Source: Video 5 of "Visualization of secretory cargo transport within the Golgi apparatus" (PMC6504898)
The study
The authors use fast super-resolution confocal live imaging (SCLIM) of budding yeast, Saccharomyces cerevisiae, whose Golgi cisternae are scattered rather than stacked, to film a secretory cargo protein together with resident proteins of different Golgi compartments.

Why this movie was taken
It is a second example of three-colour 3D time-lapse imaging of cargo with cis- and trans-Golgi markers. The cells are uso1-1 temperature-sensitive mutants, in which ER-to-Golgi transport is blocked at 37°C. They were held at 37°C for 30 min so that heat-shock-induced cargo was made and accumulated in the ER, then shifted to 24°C to release the block and filmed. Green: Axl2-GFP, a transmembrane cargo destined for the plasma membrane of the bud. Red: Mnn9-mCherry, cis-Golgi. Blue: Sys1-iRFP, trans-Golgi. It is a single merged panel, a 3D reconstruction with X/Y/Z axes at lower left. A white arrowhead and a white arrow were added by the authors to mark two cisternae they follow. The frame interval and scale of this movie are not stated, and no clock or scale bar is seen in the frames checked.

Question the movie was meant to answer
Where is the cargo relative to the cis- and trans-Golgi markers over time, and do the signals on individual cisternae change?

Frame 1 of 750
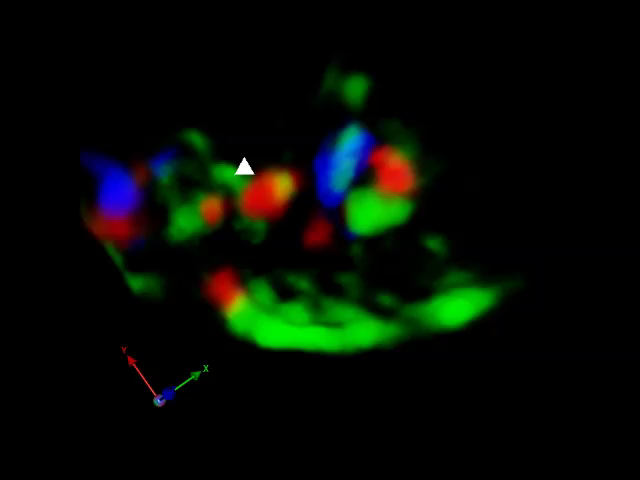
Budding yeast scatters its Golgi as separate cisternae, so each can be followed as it receives cargo from the ER and passes it toward the plasma membrane. Here Mnn9, a mannosyltransferase, marks cis cisternae, Sys1 marks trans cisternae, and Axl2 is the transmembrane cargo. At 37°C the mutant Uso1 tether fails, so COPII vesicles cannot deliver efficiently and new Axl2 backs up in the ER; 24°C restores delivery. The movie then asks whether cargo hops between stable compartments or stays in a cisterna while its resident proteins change, as maturation predicts.

Much of the Axl2 still lies in a long curved sheet with small branches, probably peripheral ER, though no ER marker confirms this. Export has apparently begun: the arrowhead-marked cisterna is rich in Mnn9 and shows Axl2 overlap confined to one side, suggesting that cargo occupies only part of it. Another Mnn9 cisterna abuts the end of the cargo-filled sheet, as expected if cis-Golgi collects cargo at the ER, although proximity alone does not prove transfer. Axl2 also overlaps part of an elongated Sys1 cisterna, so some cargo may already have reached trans-Golgi. Mnn9 and Sys1 mostly occupy separate or adjoining domains, and one frame cannot show which way any cisterna is changing.

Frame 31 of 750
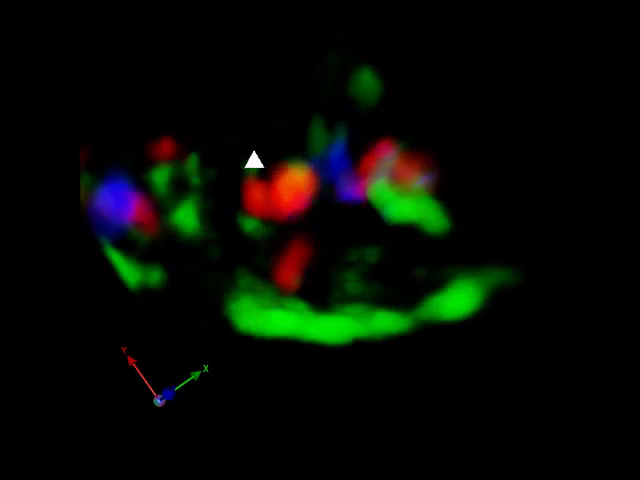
The arrowhead-marked cisterna keeps its cis identity while its cargo spreads, with no clear sign yet that it holds more. Axl2, earlier confined to a compact patch on one side, now lies as a fainter haze through much of the larger lobe, still strongest at one edge. Its peak is lower and its total about the same as before, so the cargo looks redistributed within the membrane. Strong Mnn9 could also dim Axl2 lying behind it in this rendering. A second Mnn9 lobe beside it carries little Axl2; it could be an extension of the same cisterna or a neighbour that has docked. Sys1 is at most a faint trace along the lower rim, too weak to call a cis-to-trans switch.

The ER-like sheet remains heavily loaded, so export has removed only part of the backlog. The Mnn9 cisterna at its end is gone from there, and an elongated one now meets the sheet farther along with almost no Axl2, so contact need not mean immediate filling. The elongated trans cisterna has shrunk and lost most of its Axl2 overlap, perhaps through carrier departure, though movement or rotation could also explain this. Beside it, Mnn9, Sys1 and Axl2 now partly overlap, which could be a transitional cisterna or closely packed separate ones.

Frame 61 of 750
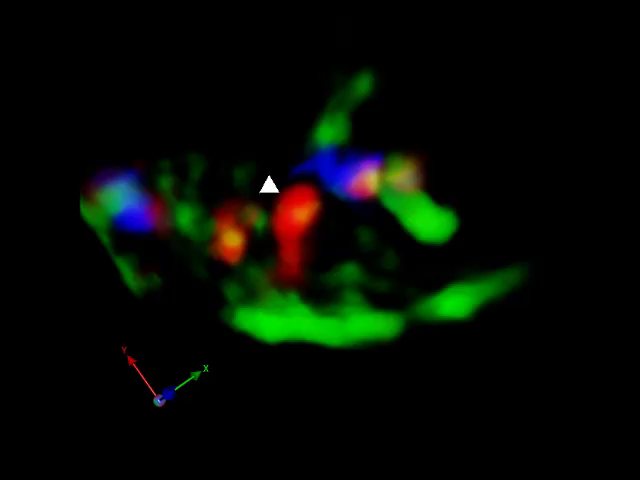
The arrowhead-marked cisterna remains cis, and its cargo load has not risen steadily. Mnn9 is still strong and Sys1 is not evident there, while Axl2 has contracted from much of the lobe to a patch on one side, which suggests a shifting cargo domain or some cargo loss. Its Mnn9 signal now runs as a stalk down to the ER-like sheet, where a separate elongated cisterna lay before. The two may have docked or fused, or may merely overlap in projection. The smaller lobe beside it has probably separated: a Mnn9 cisterna now lies apart with a concentrated Axl2 focus, so cargo may be filling it, although the step between volumes leaves its identity uncertain.

The neighbouring trans cisterna is extended again, which weakens my earlier suggestion that it shrank by carrier departure. One end combines Sys1, Mnn9 and Axl2, consistent with a transitional zone or close contact. The far Sys1 cisterna now overlaps Axl2, so cargo may have reached trans membranes there, while the ER-like sheet stays full.

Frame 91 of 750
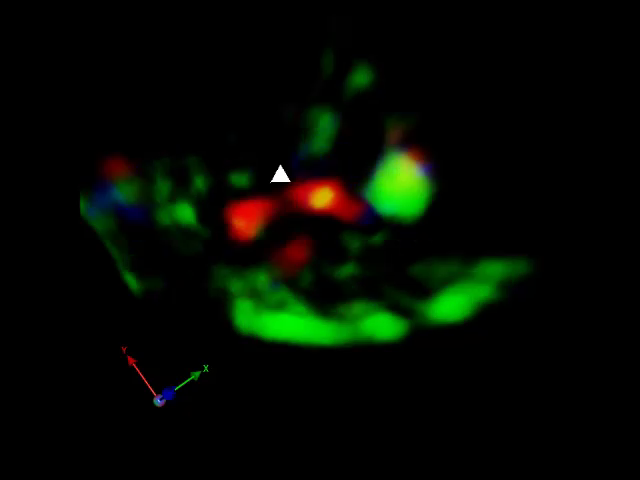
The arrowhead-marked cisterna is still cis, and its cargo has gathered into a compact zone. Axl2 now forms a brighter focus inside a Mnn9-rich body that has stretched sideways, so the earlier contraction looks more like cargo being concentrated, or freshly delivered, than lost. The Mnn9 stalk toward the ER-like sheet has gone, leaving a dim, separate Mnn9 body near the sheet. This argues against stable fusion and favours brief contact or overlap in projection. The Mnn9 cisterna on the other side now nearly joins the marked one but shows less Axl2, so its apparent filling was not sustained.

Sys1 is unusually faint throughout the cell at this time point, at the far trans cisterna as well as the near one. The loss of visible Sys1 from the neighbouring trans cisterna therefore probably does not mean that it dispersed, and the lack of more than a trace at the marked cisterna is weak evidence. A large, rounded Axl2 body now sits where the trans cisterna was, with moderate Mnn9 across part of it and only thin Sys1 at its margin. It may be a cargo-filled cis cisterna overlying ER or pressed against it. The ER-like sheet remains loaded.

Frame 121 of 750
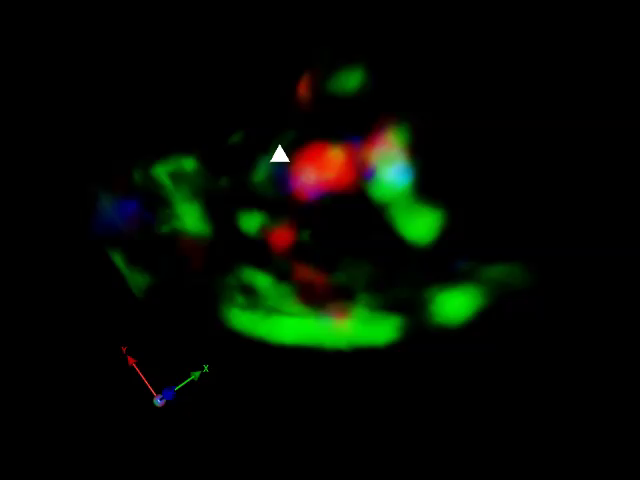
The arrowhead-marked cisterna may be starting its cis-to-trans transition. It has rounded up and is still dominated by Mnn9, but Sys1 now overlaps its lower edge, opposite the side where a trace touched it before. If this persists and grows, it would support maturation beginning in a local zone; a dim Sys1 body adjoins the same edge, so docking or overlap in projection could also explain it. Axl2 remains inside but is less concentrated, lying mainly on the side away from Sys1 with a weaker patch near the Sys1-rich edge. The neighbouring Mnn9 lobe is no longer separate there and may have merged or moved.

The large Axl2 body now resolves into a part carrying strong Sys1 and some Mnn9, and an Axl2-only lobe. Sys1 is visible there again, which fits the trans cisterna having stayed in place rather than dispersed, and makes the Axl2-only lobe the better candidate for ER. Small Mnn9 bodies lie near the still-loaded ER-like sheet, and one overlaps it, a plausible site of cargo uptake.

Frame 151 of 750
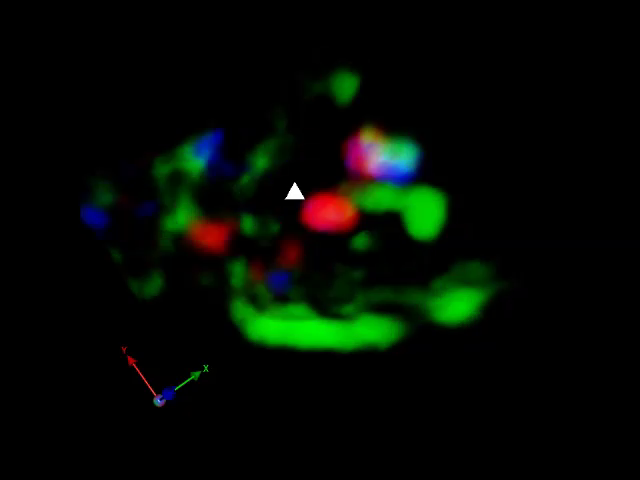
The arrowhead-marked cisterna has not pushed quickly on toward trans identity, but it has not lost Sys1 either. It is now a compact, Mnn9-dominated oval that has moved closer to the ER-like sheet. The Sys1 zone of the last time point has weakened into a faint signal spread through much of the body. That could be an early, low level of trans resident arriving, with the brighter patch before it partly a neighbour in contact; only a further rise would tell. Axl2 overlap is weaker and lies mainly at the edge where a cargo-rich arm meets the cisterna. That arm extends from the Axl2-only lobe, which is probably ER, so this could be a site of cargo uptake, though overlap in depth is possible.

The neighbouring mixed cisterna has separated from that lobe, supporting the view that the two are different compartments. Sys1 now spreads along its lower edge, with Mnn9 concentrated on one side and Axl2 with Sys1 on the other. This segregation fits a cisterna in transition with cargo in its trans-like zone, or two tightly apposed cisternae. The main ER-like sheet remains loaded.

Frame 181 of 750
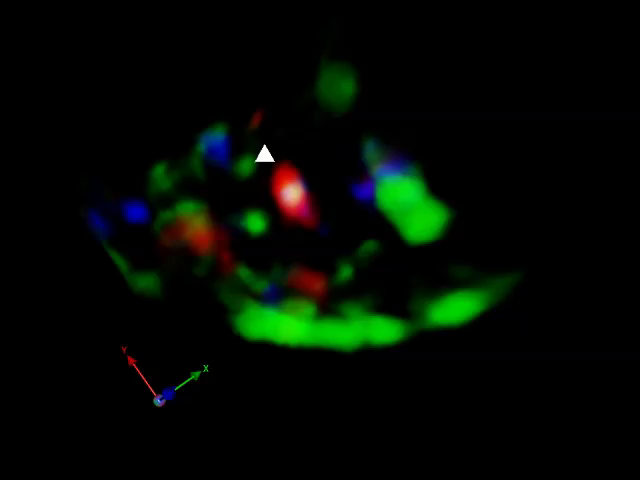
The arrowhead-marked cisterna has regained a concentrated cargo zone and is gaining Sys1, although Mnn9 still dominates most of its length. It has stretched and pulled clear of the cargo-rich arm, and a compact central focus now combines Axl2, Mnn9 and Sys1, with more Sys1 along one flank and near the tapered end. Cargo gathering after contact with the probable ER arm fits uptake there, though transfer itself was not seen. Sys1 here is about twice as strong on average as in the faint, spread-out signal before, which fits a trans zone forming around the cargo. It dipped once already, so continued growth and a fall in Mnn9 are needed before I call it maturation.

The neighbouring mixed cisterna has lost nearly all its visible Mnn9, leaving Sys1 and some Axl2 against an enlarged Axl2-only body. That is the direction maturation predicts, but the cisterna may have broken up or moved behind the cargo-rich membrane. Elsewhere, a Mnn9 cisterna now overlaps Axl2, suggesting it is filling too, while the main ER-like sheet remains loaded.

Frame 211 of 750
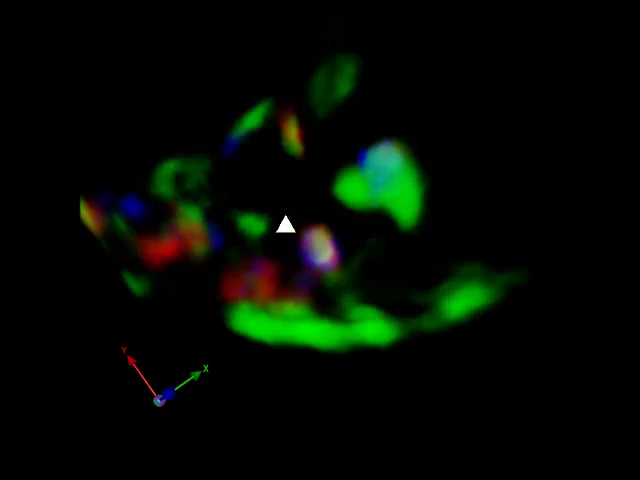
The arrowhead-marked cisterna now looks truly transitional, with cis and trans residents sharing a membrane that still holds cargo. Sys1, previously limited to the central focus, one flank and the tip, now extends through nearly all of a shorter, rounder body. Mnn9 no longer dominates and is strongest at one edge, while Axl2 has spread from a small focus through most of the interior. This is the strongest sign of maturation so far: Sys1 has about doubled as Mnn9 fell by about a third, probably through COPI retrieval, and cargo stays in place. Fusion with a trans cisterna could give the same mixture, so continued loss of Mnn9 is the test.

In the neighbouring large body, Sys1 now overlaps Axl2 broadly, so my suggestion that the trans cisterna there had broken up looks wrong; it may hold cargo or overlie probable ER. Near the still-loaded ER-like sheet, Mnn9 membranes are more extensive and overlap Axl2 along the contact, a plausible uptake site. A small Mnn9 cisterna farther away also overlaps Axl2, suggesting that other cis cisternae are loading.

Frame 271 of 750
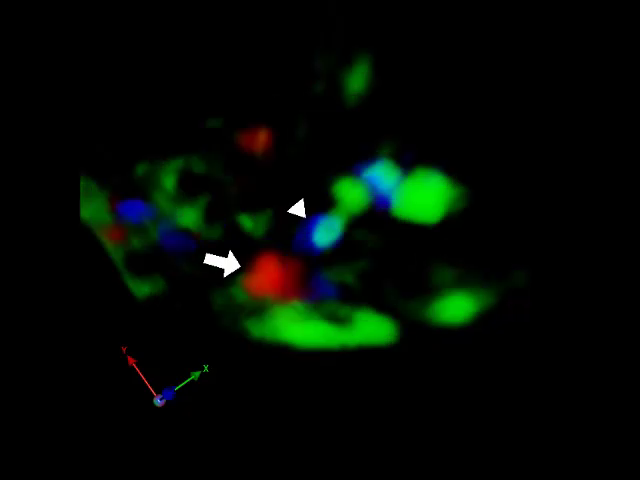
The arrowhead-marked cisterna has completed its cis-to-trans switch while still holding cargo. It passes the test I set: Mnn9 is no longer detectable, Sys1 fills the body, and Axl2 stays inside, first spread through much of it and then gathered into a bright zone on one side. Cargo therefore did not have to leave for a separate trans compartment; the residents around it changed, as maturation predicts. Simple fusion with a trans cisterna would not by itself remove Mnn9, which was probably recycled in COPI vesicles, too small to see here.

The newly arrow-marked cisterna is compact, rich in Mnn9 and almost free of Axl2, although it lies against the still-loaded ER-like sheet. It probably formed from Mnn9 membranes already there and is at an earlier stage. A small Sys1 body beside it may be a fragment left as the matured cisterna moved away. The neighbouring trans cisterna now sits distinctly between two Axl2-only bodies with cargo overlapping much of it, so it had not broken up.

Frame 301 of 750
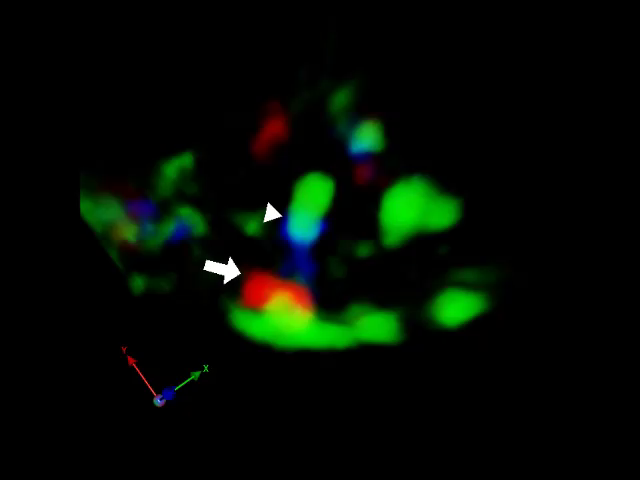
The arrow-marked cisterna appears to have begun loading cargo while still cis. Axl2, almost absent from it before, now overlaps Mnn9 in a distinct zone on the side facing the ER-like sheet, while the far side remains largely cargo-free. This polarity suggests uptake at the ER contact, with Uso1-dependent vesicle delivery restored, though overlap in depth could contribute. Sys1 lies near its edge but has not replaced Mnn9.

The arrowhead-marked cisterna keeps its trans identity and its Axl2, which supports the earlier switch. Its Sys1 now extends as a stalk toward the arrow-marked cisterna, so the small Sys1 body there may be connected to it rather than a shed fragment. The adjoining Axl2-only lobe is now a broad extension of its cargo zone. I called that lobe probable ER, but it could be cargo separating from Sys1 before export.

The neighbouring trans cisterna has probably moved away from the large Axl2 body, since a similar Sys1–Axl2 body now lies farther off beside a little Mnn9.

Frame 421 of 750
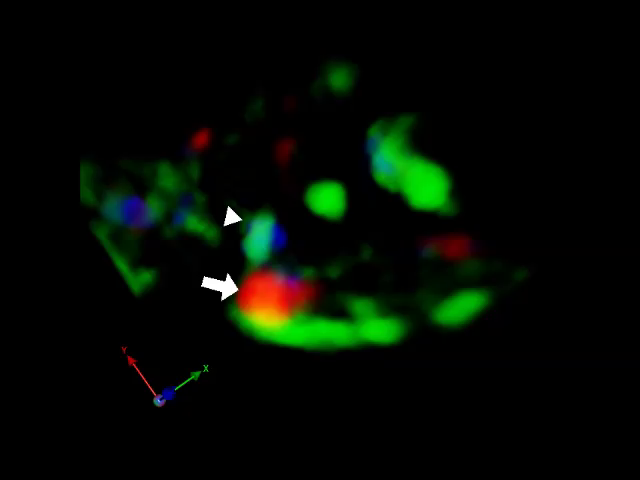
The arrow-marked cisterna is still cis and still at the ER-like sheet, with cargo most visible where the two meet. The movie pauses on the earlier time point to show Axl2 alone, where cargo bulges from the sheet into the cisterna. Axl2 there is clearly stronger than in the merged view, so bright Mnn9 dims overlapping cargo and the merged panels understate the load. The bulge fits uptake at the contact, but does not exclude overlap in depth. Now the cisterna is rounder and even richer in Mnn9, and strong Axl2 shows only at the edge on the sheet, with at most a faint spread inward. Cargo may have shifted or partly withdrawn, but the denser Mnn9 could equally be hiding it. Sys1 is only a small patch on the opposite side.

The arrowhead-marked cisterna stays trans and keeps Axl2, with a Sys1-only domain at its side. Its stalk has gone, leaving it compact and close to the arrow-marked cisterna. The Axl2-only lobe now lies apart as a rounded body, so calling it an extension of the cargo zone looks doubtful. It could be ER or cargo that separated, though it seems too large for a single secretory vesicle.

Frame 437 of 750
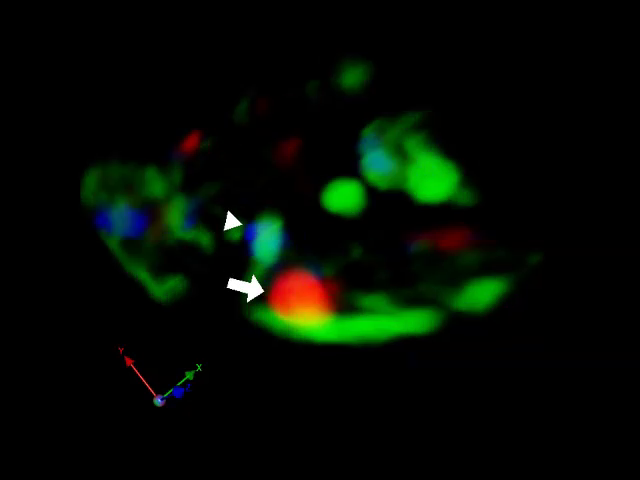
The reconstruction is now being turned, as the axes show, so differences here mostly reflect viewing angle and should not be read as trafficking; some time may also have passed. The new angle does test the contacts. The arrow-marked cisterna is still full of Mnn9, and the Axl2 overlap that can be seen lies where it sits on the ER-like sheet. Overlap that survives this modest turn makes a real contact more likely than chance alignment in depth, although it does not show cargo crossing. Sys1 no longer overlaps the Mnn9 flank and is only a faint trace at the rim, so the patch I noted there was probably a neighbouring membrane and not early maturation.

The arrowhead-marked cisterna keeps Axl2 and Sys1 together without detectable Mnn9. Its Sys1-rich margin now appears mainly on the opposite side, so Sys1 may partly surround a cargo-rich centre, though rearrangement is possible. The rounded Axl2-only body remains clearly separate.

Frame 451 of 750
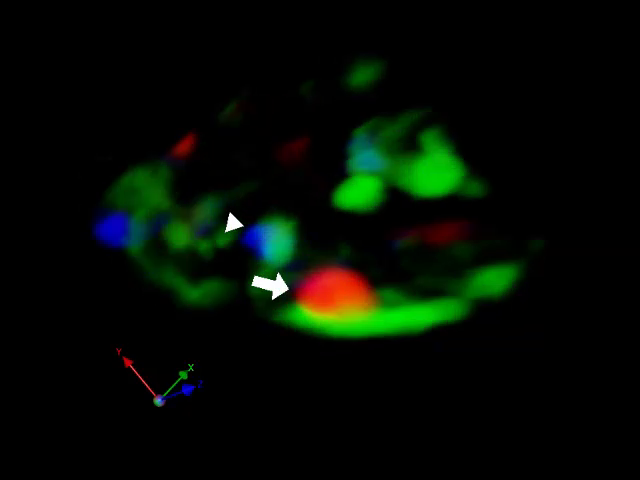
The turn continues, so this is still probably the same moment seen from another side, with no evident trafficking step. It strengthens the case for contact between the arrow-marked cis cisterna and the ER-like sheet: the Mnn9 body now looks like a broad dome seated on the sheet, and Axl2 overlaps it along the base from this angle too. A weaker Axl2 contribution may extend into the dome. Because bright Mnn9 dims cargo that overlaps it in this view, how far the dome is loaded cannot be judged here. Sys1 is still only a trace at its rim.

The arrowhead-marked trans cisterna now separates into a Sys1-only side and a side where Sys1 and Axl2 mix. Cargo therefore seems to occupy one zone of the cisterna, and my suggestion that Sys1 surrounds a cargo-rich centre looks less likely. At the far end of the cell, another Sys1 body pulls largely clear of Axl2, showing that some apparent overlap there came from projection.

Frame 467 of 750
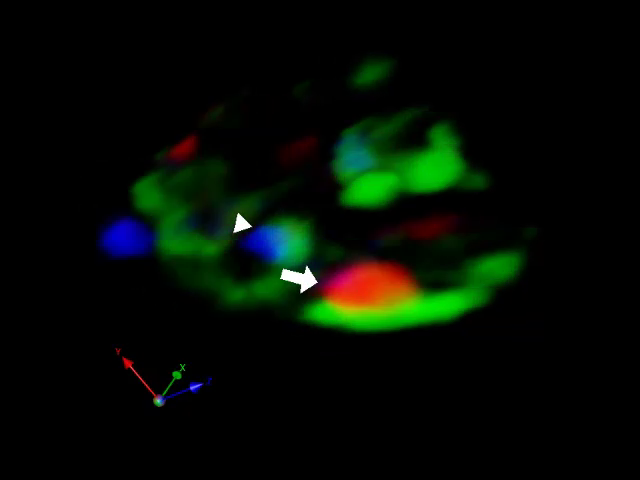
The turn continues with no evident trafficking step, but it sharpens the picture of how cargo and residents are arranged. The arrow-marked cis cisterna still rests on the ER-like sheet, with Axl2 and Mnn9 overlapping along its base, so the contact has held through every angle. Its longer, flatter outline may partly reflect poorer depth resolution. Sys1 again overlaps its Mnn9 on the flank facing away from the sheet, so I dismissed that patch too readily as a neighbour: it could be a small early trans domain or a closely apposed membrane, but one moment cannot show whether it grows.

The arrowhead-marked trans cisterna now shows a larger Sys1-only part, with Axl2 mixed into the other side, which supports cargo occupying a zone within it. The Sys1 body at the far end pulls clear of Axl2, so it is probably a trans cisterna with little cargo, either not loaded or already emptied.

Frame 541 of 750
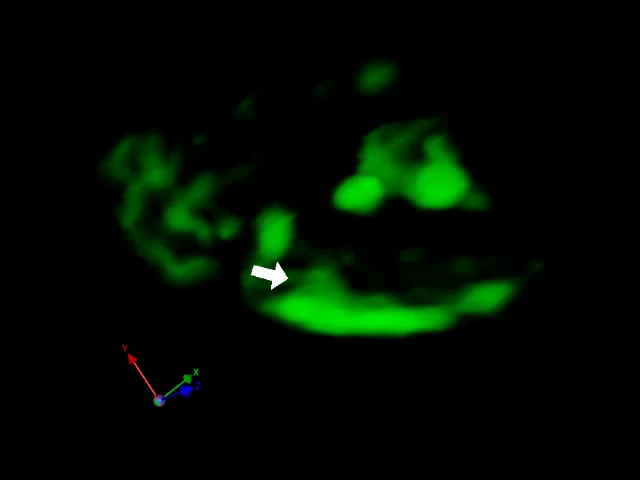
The arrow-marked cis cisterna holds more cargo than the merged view shows. With Mnn9 and Sys1 hidden, at the same viewing angle as before, Axl2 rises from the ER-like sheet as a dimmer mound within the space the Mnn9 dome occupied. As the view turns, the mound resolves into a tapered projection joined to the sheet by a broad base. Strong Mnn9 had been masking moderate Axl2: within the dome the cargo signal reads about half as high again once Mnn9 is removed, while Axl2 away from the markers is unchanged. The gradient, brightest at the sheet and fading outward, fits cargo entering at the contact, probably by short-range COPII delivery, although blur from the bright sheet could add to it and direct continuity is not resolved.

No trafficking step is evident; this is probably still one moment. Axl2 in the trans cisterna forms a compact body, while its Sys1-only side and the far Sys1 body lack detectable cargo, supporting zoned cargo. The branched Axl2 network at that end looks ER-like.

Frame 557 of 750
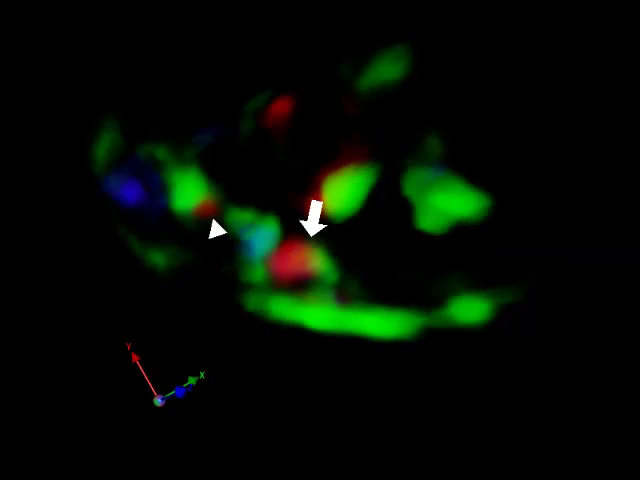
The arrow-marked cisterna now carries cargo away from the ER-like sheet while remaining cis, so the movie appears to have resumed at a later time point. Its Mnn9-rich body is rounder and stands clear of most of the sheet. Axl2 is concentrated along one flank, overlapping Mnn9 at the boundary and trailing toward the sheet as a dimmer strand. That fits cargo loaded at the contact being kept in its own zone as the cisterna pulls back, and it makes blur from the sheet a less likely source of the earlier mound. The strand could be a remaining contact or an ER branch, and the changed view limits this reading. Sys1 is at most a weak tint in the Mnn9 body, so maturation is not yet evident.

The arrowhead-marked cisterna, now pressed against it, still combines Sys1 and Axl2 without clear Mnn9, so its trans state is stable. Elsewhere, Mnn9 borders and partly overlaps a large Axl2 body, possibly another loading site. The far Sys1 body remains nearly cargo-free.

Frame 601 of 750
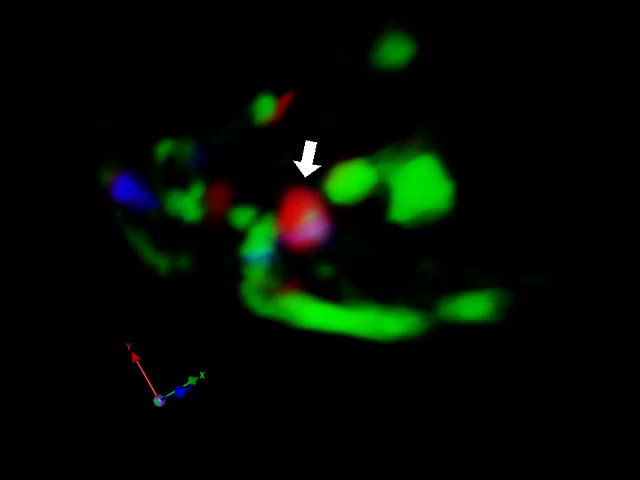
The arrow-marked cisterna has left the ER-like sheet and now carries trans residents as well as cis ones. The viewing angle is the same as before, so its separation is real movement. The Axl2 strand toward the sheet has gone, leaving only a faint isolated spot, which favours a transient contact over a stable ER branch. Mnn9 still dominates, but Sys1 now overlaps it in a distinct zone on one side, with a small Axl2 focus at the zone's inner edge. Cargo has thus stayed aboard, though less concentrated than before, and lies where cis and trans domains meet. Sys1 recruitment by maturation would explain this. However, a faint Sys1 bridge links the zone to the trans membrane beside it, so docking or transfer from that older cisterna is a serious alternative, and Mnn9 must now decline.

The arrowhead is gone, and where its cisterna lay Sys1 is a narrower band across an Axl2 column continuous with the sheet. That trans cisterna has not vanished: part of it seems to remain as this band, and part of its Sys1 may have joined the arrow-marked cisterna. The column may be ER.

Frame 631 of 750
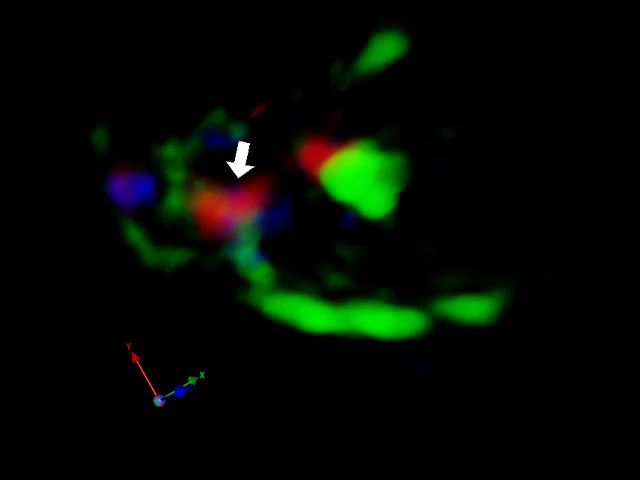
The arrow-marked cisterna remains mixed and has not yet passed the test of losing Mnn9. It has moved toward the ER-like network at the end of the cell and spread into a broad Mnn9 crescent, continuous from end to end. Sys1 overlaps its middle and lower edge, but weakly and in patches, so the trans zone seen before has not grown. Axl2 is spread thinly through the arm nearer that network, with no sign that the cisterna holds more than before. A dim Mnn9 body lay on that side before, so this arm could be a cargo-bearing neighbour that docked or fused, or the original cisterna may have stretched.

The Axl2 column from the sheet has thinned, and its upper part now mixes with Sys1 where it meets the cisterna. Some of the earlier trans cisterna therefore probably persists there, in contact with the marked one. A separate Sys1 body also lies close by, so docking remains an alternative to maturation. Elsewhere, a Mnn9 cisterna abuts the large Axl2 mass with overlap at the boundary, another possible loading site.

